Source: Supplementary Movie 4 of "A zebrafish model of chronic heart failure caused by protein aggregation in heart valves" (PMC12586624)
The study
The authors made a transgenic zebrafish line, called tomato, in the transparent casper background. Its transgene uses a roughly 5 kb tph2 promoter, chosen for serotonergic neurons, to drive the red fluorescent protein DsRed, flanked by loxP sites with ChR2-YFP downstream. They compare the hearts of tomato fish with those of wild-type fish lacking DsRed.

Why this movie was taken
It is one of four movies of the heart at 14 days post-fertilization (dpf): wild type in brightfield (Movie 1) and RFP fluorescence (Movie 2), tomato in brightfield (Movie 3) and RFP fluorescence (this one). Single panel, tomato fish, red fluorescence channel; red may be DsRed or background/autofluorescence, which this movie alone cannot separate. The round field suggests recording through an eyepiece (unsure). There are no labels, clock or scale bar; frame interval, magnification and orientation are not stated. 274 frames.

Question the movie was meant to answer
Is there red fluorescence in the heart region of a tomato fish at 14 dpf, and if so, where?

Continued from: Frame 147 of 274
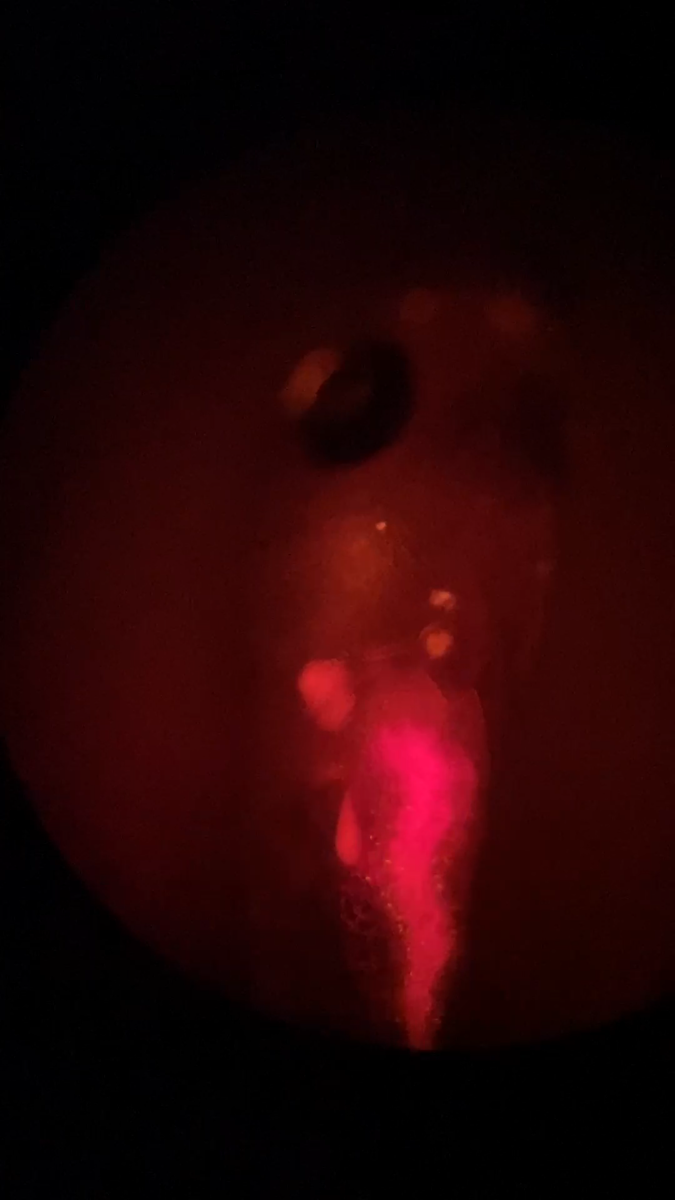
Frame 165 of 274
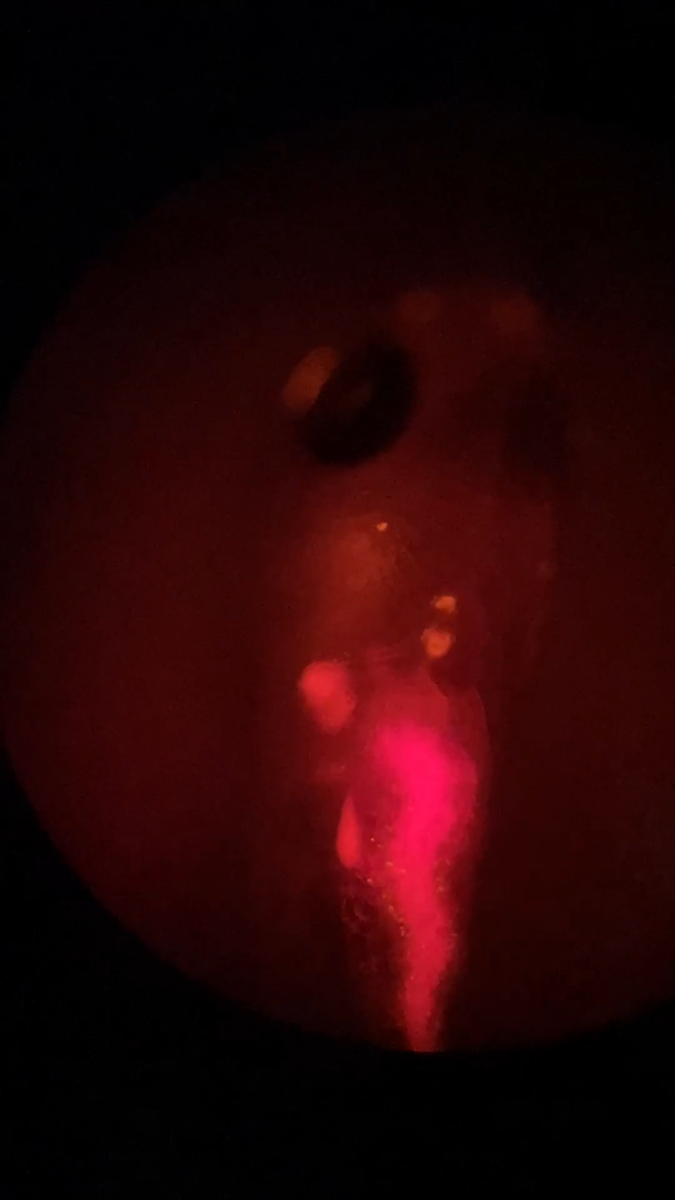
The heart completes about three beats, with the presumed ventricle emptying near frames 152, 157 and 162 and nearly full again at frame 165. Each contraction still reduces the rear patch by about a third, so the beat has neither weakened nor slowed under continued illumination.

The compact body's rear lobe looks somewhat fuller and its indentation softer by the end, but it shows no cycle matching the heart's and so is not filling with blood. The teardrop does not empty, and the gut forms no travelling constriction. The net-like tissue is fainter than before the dimming near frame 146, probably through illumination or focus.

The specks along the gut differ in hue from the main gut mass. Casper fish retain xanthophores, whose pigments can autofluoresce, and similar specks in the wild-type fish show that DsRed is not needed. The compact body resembles the wild-type compact body in hue, whereas the heart patches have a different hue; camera colour cannot identify DsRed, but it suggests that the heart and compact body emit from different material.

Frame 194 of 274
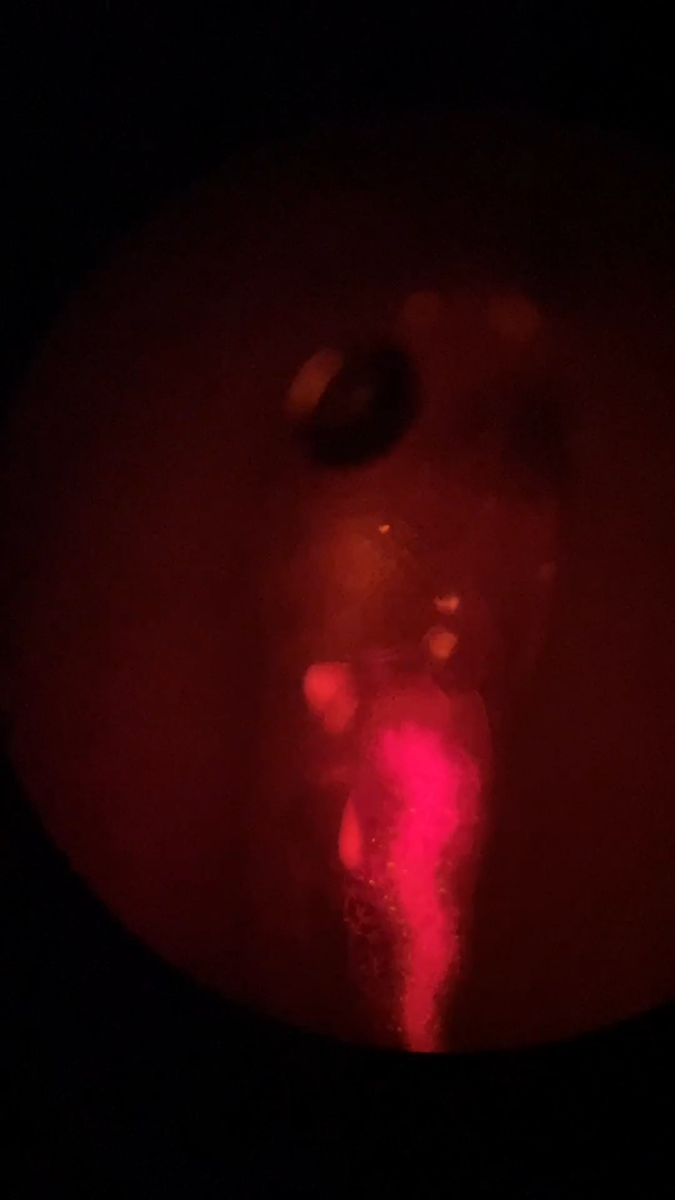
The heart beats five to six times in these 29 frames and ends in contraction. The presumed ventricle is smallest near frames 167, 173, 179, 184, 189 and 194, a regular spacing with no visible arrhythmia. The smaller, forward-shifted appearance of the patches in the last frame is systole.

The compact body's indentation is sharper again and its rear lobe less full, without any link to the beat. Its front lobe stays brighter than the rear one, which could come from depth, focus or tissue thickness. A small shared shift of the eye, compact body and teardrop is whole-fish movement.

The teardrop does not empty, and the gut forms no travelling constriction. The net-like tissue is clearer again, so its fading was partly reversible. The strong regular beat also shows that the fish is alive and its circulation driven while the red signal is recorded.

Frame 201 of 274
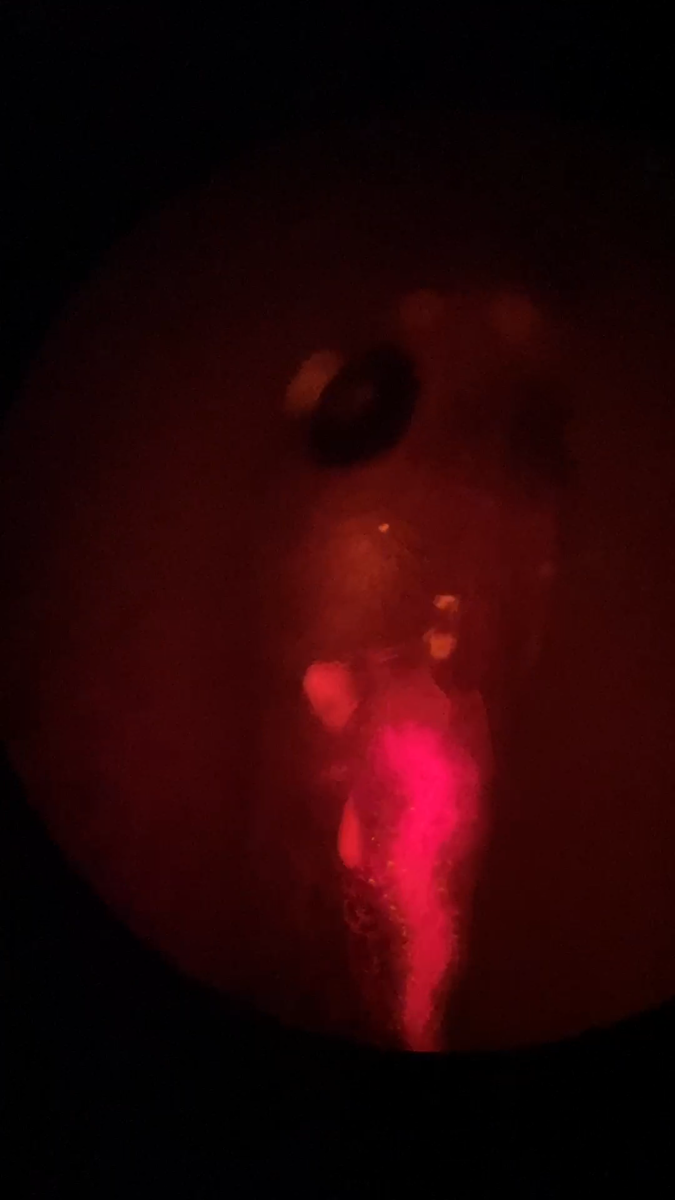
The heart passes through a little more than one beat. The presumed ventricle starts empty at frame 194, fills over the next few frames, contracts again near frame 200 and has begun to refill at frame 201. Its patch and the front patch therefore change outline for a physiological reason, and they return to similar shapes at the same phase of each cycle.

The compact body's outline flickers between two-lobed and wedge-shaped within a few frames, with no narrowing and refilling in step with the heart. It also lies to the side of the beating tissue, so this flicker probably comes from focus or image processing and says nothing about filling.

The teardrop keeps its volume, and the gut forms no travelling constriction. Red signal persists in the same places, including the beating heart, but its source remains unresolved.

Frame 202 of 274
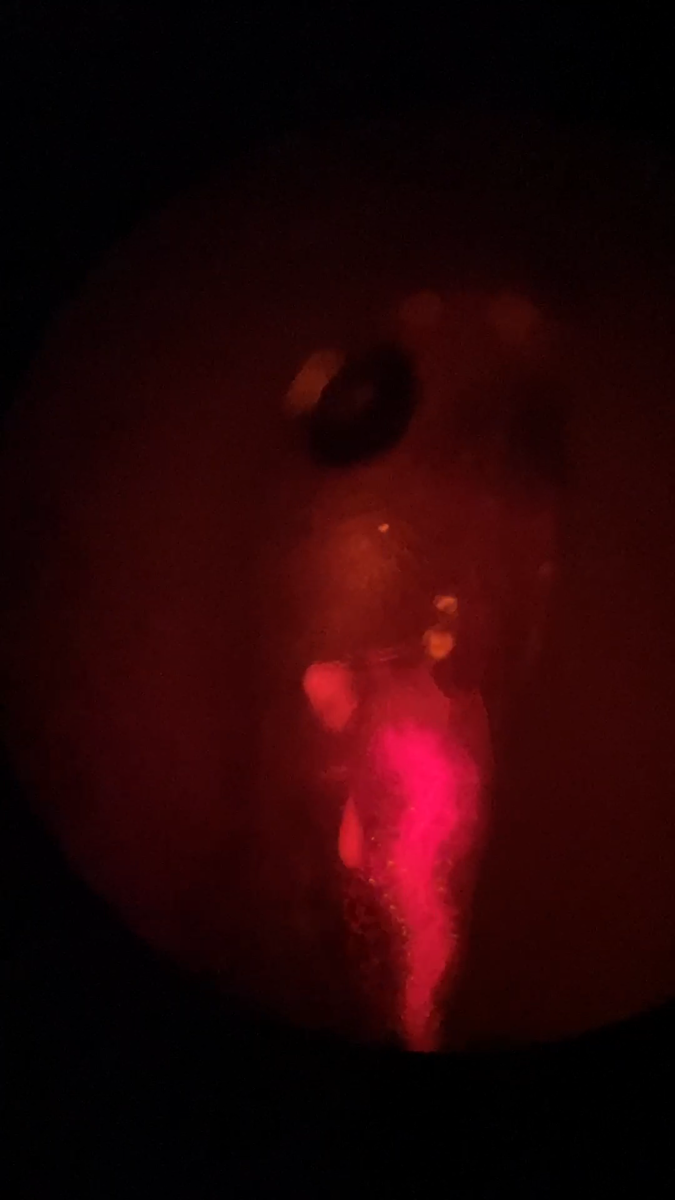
The ventricle is refilling. The rear patch grows by nearly a fifth over this single frame step and brightens, while the front patch settles slightly back toward the ventricle, the reverse of what happens during ejection. Such a change within one frame is easily missed by eye but falls at the expected phase of the regular cycle.

The compact body and teardrop keep their size, and the gut keeps its course without a constriction. The net-like tissue and surrounding field are slightly dimmer, probably from illumination or exposure, because loss of fluorophore would not be expected to affect separate tissues together within one frame. The heart patches persist and brighten with filling despite this. DsRed and autofluorescence remain unseparated.

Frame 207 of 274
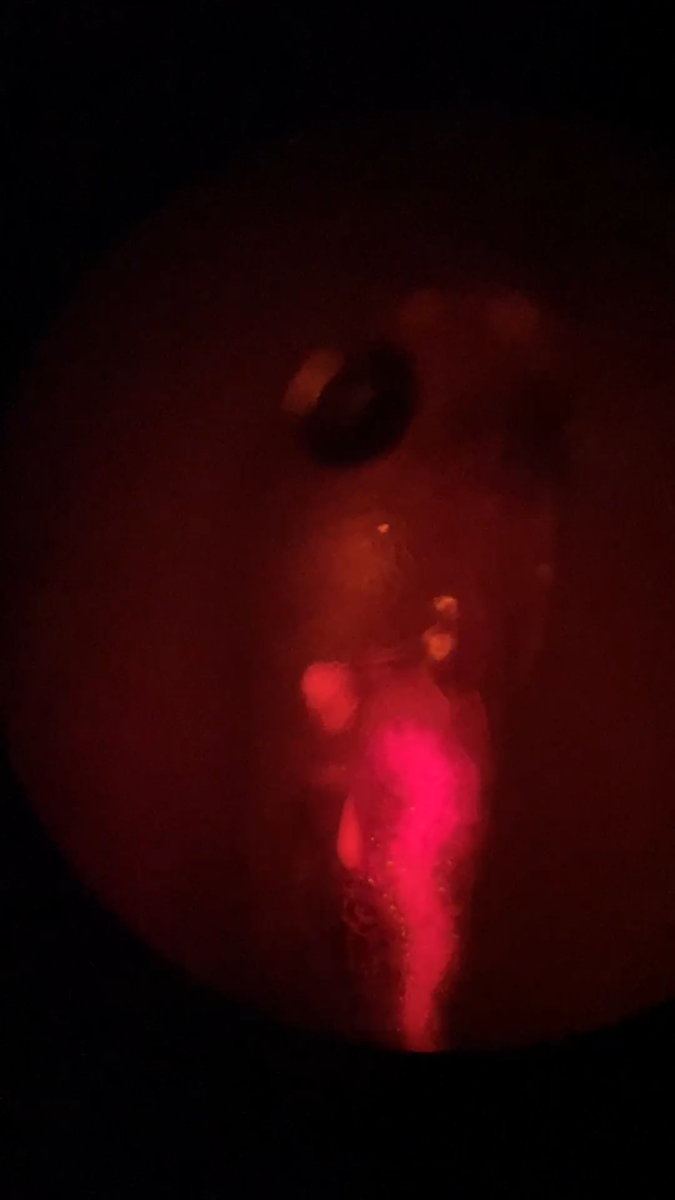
The heart completes one beat in these five frames. The presumed ventricle is filling at frame 202, becomes fullest within the next two frames, contracts sharply near frame 205 and is filling again at frame 207. The interval nearly equals one cycle, so the first and last frames look alike although a full contraction has happened between them.

The compact body's front lobe looks rounder and the step to its rear lobe clearer, and this form holds over the last few frames instead of reversing with the contraction. It is therefore not a phase of the beat; focus or image processing is more likely.

The teardrop keeps its volume, and the gut forms no travelling constriction. The net-like tissue is a little clearer again, which argues that its last fading was not fluorophore loss. The red signal stays in the same places, its source still unresolved.

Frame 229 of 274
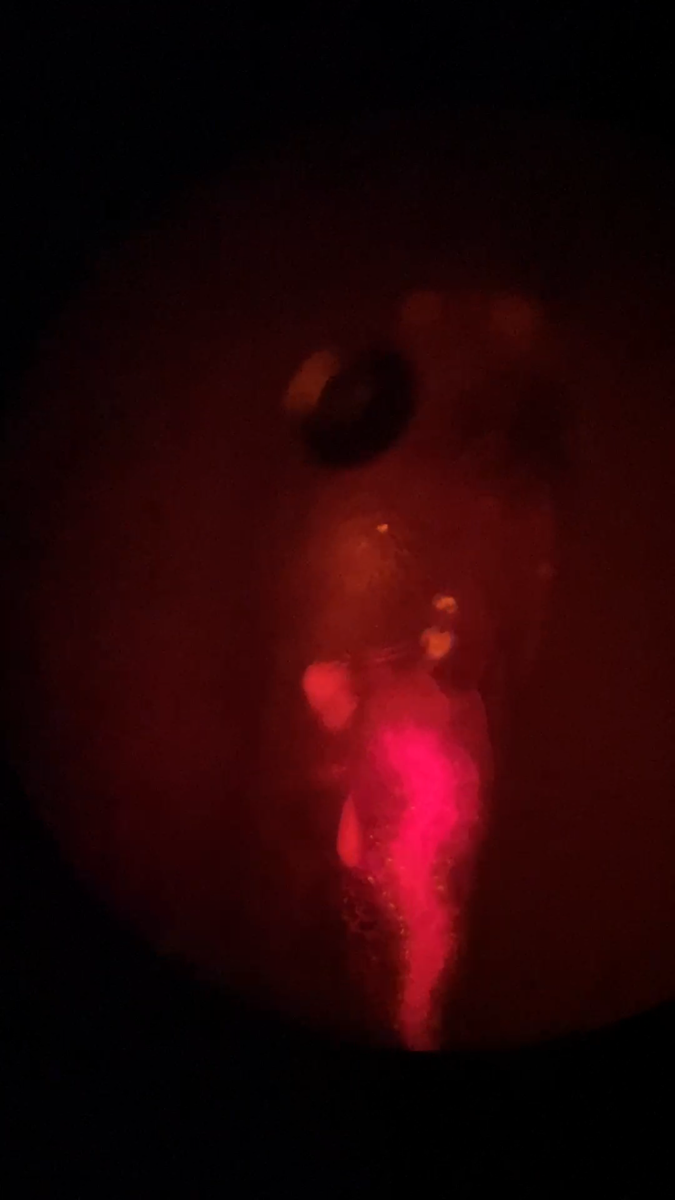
The heart beats about four times, with the presumed ventricle emptying near frames 211, 216, 221 and 227 and close to full at frame 229. The rate and the size of each contraction match earlier beats, so pumping is stable.

The compact body's lobes become clearer and softer without following those beats, and it ends at much the same size. The band between it and the heart now looks more like two fine strands, which could be the two edges of the cleithrum or gill-cover margin becoming better resolved.

The teardrop does not empty, and the gut forms no travelling constriction. The field dims at the end while the heart patches and compact body stay bright, so both signals are local rather than general haze. For the heart, DsRed and autofluorescence both remain possible; for the compact body, the similar structure in the wild-type fish favours autofluorescence.

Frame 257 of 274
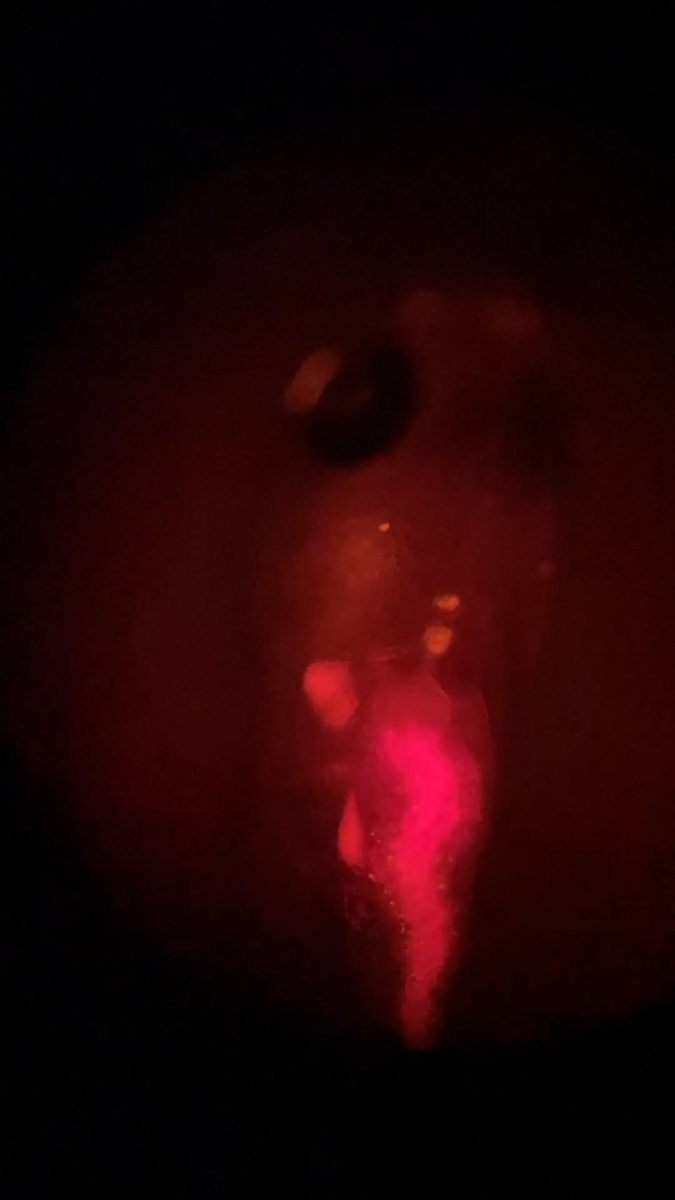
The heart completes about five beats in these 28 frames, with the presumed ventricle smallest near frames 232, 237, 242, 248 and 253 and nearly full at frame 257. Its contraction still reduces the rear patch by about a third, and the front patch still shifts forward as it empties.

A dimmer, smooth-edged dome caps the front of the gut mass just behind the heart and keeps its outline. The liver occupies this position, and the wild-type brightfield movie shows a translucent, finely grained cap there that glows beside the gut under fluorescence, so liver lit by the gut is the likely identity. The swim bladder lies farther back and to the side.

The compact body does not pulse with the heart, the teardrop does not empty, and the gut forms no travelling constriction. The net-like tissue and rear gut dim by the end while the heart signal holds. Since the surrounding field darkens too, illumination is the likely cause.

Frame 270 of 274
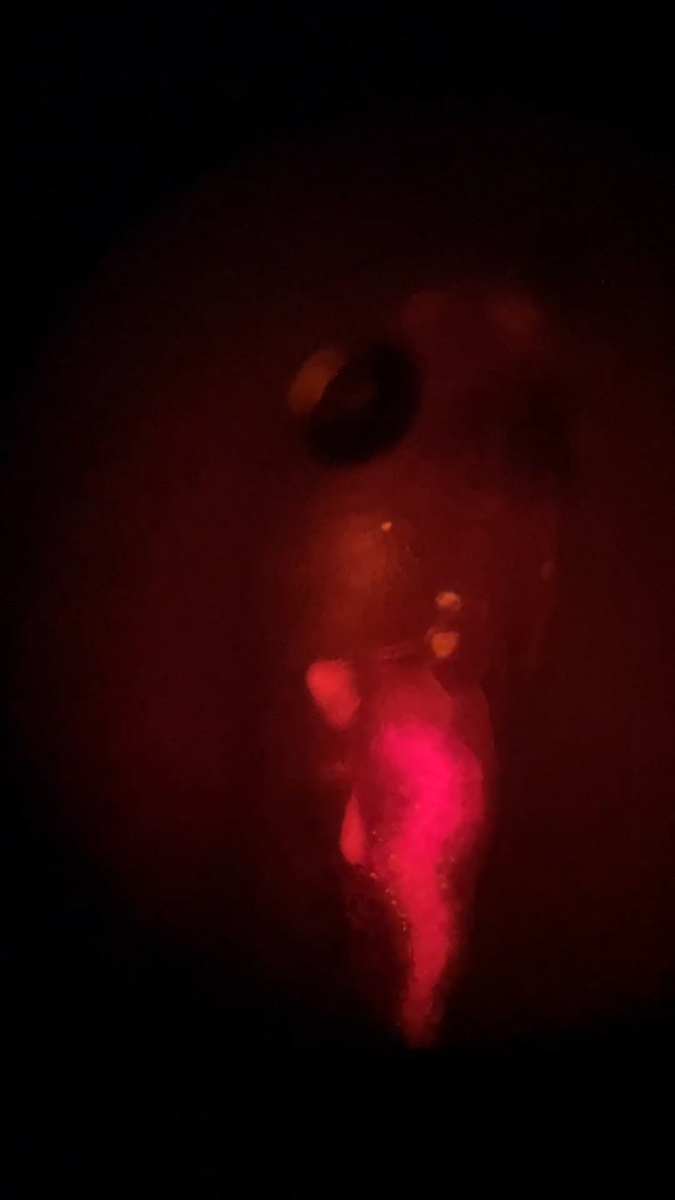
The heart beats about two to three times. The presumed ventricle empties near frames 258, 263 and 269, and frame 270 catches it early in refilling. The spacing is still five to six frames, so the rhythm has stayed regular.

The compact body keeps its two-lobed form and does not contract with the heart. The teardrop does not empty and the gut forms no travelling constriction. The dome at the front of the gut keeps its smooth edge, which suits a solid organ such as the liver. A small shared shift of the eye, compact body and teardrop is whole-fish movement.

The surrounding field continues to darken, yet the heart patches keep their brightness at each phase of the beat. Red signal is thus still present in a beating heart, though the gut is brighter, and separating DsRed from autofluorescence still rests on the wild-type comparison.

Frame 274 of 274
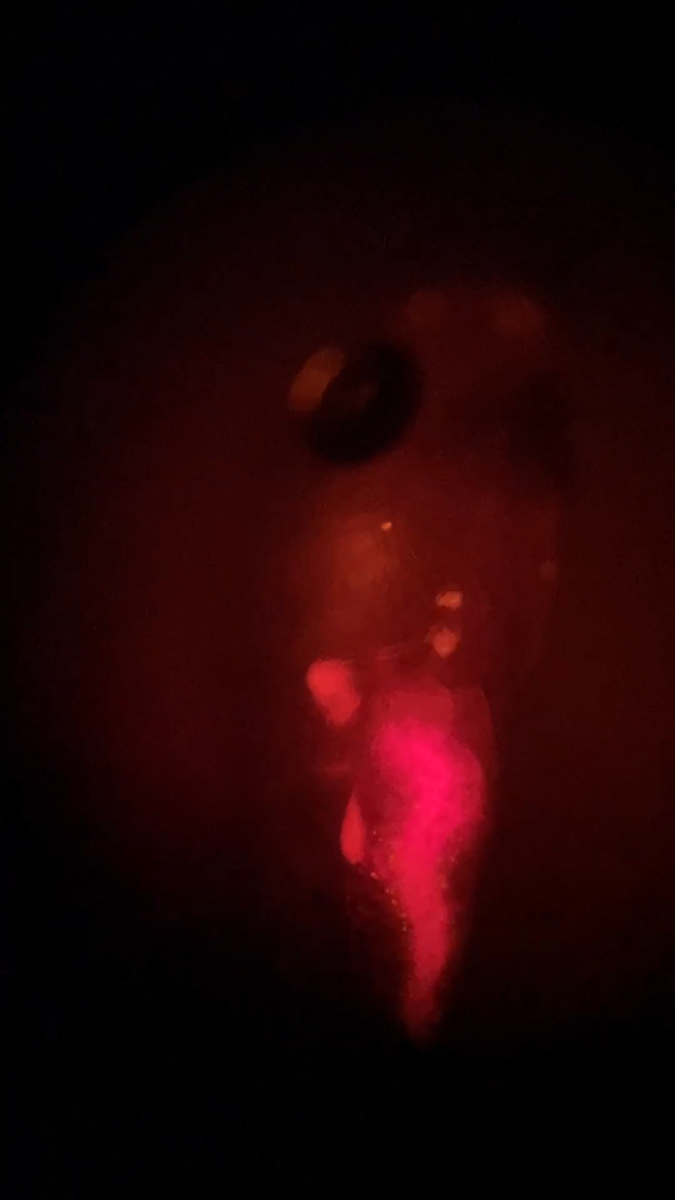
The heart fills once more and the movie ends as the ventricle empties: the rear patch widens after frame 270 and is near its smallest at frame 274. The compact body, teardrop and gut show no matching change.

Over the whole movie the two small throat patches complete about 50 regular beats, one per 5.4 frames, which identifies them as heart tissue, probably the ventricle and the outflow end. The field darkens by about a quarter to a third, mostly in the second half, without dimming the heart patches, so illumination rather than bleaching is the likely cause.

The signal is not confined to the heart. The gut and a compact body beside the heart are brighter, but the wild-type fish has both without DsRed. It shows no comparable bright beating patches, so promoter activity in the heart is the favoured explanation for the cardiac part. Only one fish of each kind is shown, in different poses, and a direct test for DsRed is still needed.

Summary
In a zebrafish larva, blood passes from the atrium to the ventricle, which ejects it through the bulbus arteriosus to the gills. Here two small fluorescent patches in the throat, just in front of the gut, beat throughout the movie: about 50 cycles in 274 frames, one per 5.4 frames, without a pause. The rear patch, probably ventricle, loses about a third of its area in each quick contraction (for example 123 to 125) and refills more slowly. The front patch, probably the bulbus or the valve at its base, shifts toward the head as the ventricle empties. A dim region behind them, where the atrium should lie, pulses at the same rate. At 30 frames per second this would be 5.6 beats per second, faster than the roughly three reported at 5-7 dpf [PMC11413934], so the unstated frame rate is probably lower. A larger compact body to the side of the heart does not pulse; neither do the teardrop and the gut, which shows no travelling constriction. Shared shifts of eye and trunk organs are whole-fish movement. The field darkens by about a quarter to a third by the end while the heart patches stay bright.

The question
Yes, with a limit. RFP-channel fluorescence is present in the heart of this 14 dpf tomato fish, in two patches behind the head that beat together (full at 123, contracted at 125, again contracted at 146, 205 and 274). Their place matches the beating heart in the tomato brightfield movie. They probably belong to the ventricle and outflow end. Because the rear patch is smaller than the brightfield ventricle, the signal may come from part of the wall or from valve regions; blur prevents assignment to a layer or cell type. The brighter compact body beside the heart is not a chamber, and a similar one glows in the wild-type fish, as does the gut. The wild-type heart region shows no comparable bright beating patches, which supports DsRed. One fish of each kind, in different poses and perhaps at different exposures, cannot prove it.

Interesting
1. The heart signal is two separate patches rather than a whole glowing heart. If it is DsRed, the transgene may be active mainly near the outflow and inflow valves or in part of the ventricle. Confidence is low because light scatter and focus could hide the rest. Confocal sections with cardiomyocyte and endocardial or valve markers, plus DsRed and tph2 in situ hybridization, would test this and whether expression reflects native tph2.

2. No discrete bright cluster is seen in the hindbrain, where raphe neurons express tph2 in other zebrafish work. The fish appears to be viewed partly from below, which puts the hindbrain on the far side, so confidence in true absence is very low. Confocal imaging from above with serotonin immunostaining would test this.

3. The gut, the specks along it and a static compact body glow in wild-type fish too, so most of the brightest signal is probably autofluorescence. The teardrop and net-like tissue lie where the swim bladder lies in brightfield and may be gut glow reflected from it, with the gallbladder as an alternative for the teardrop. Comparing fasted and fed tomato and wild-type siblings in one pose, with spectral imaging and DsRed antibody staining, would separate these.

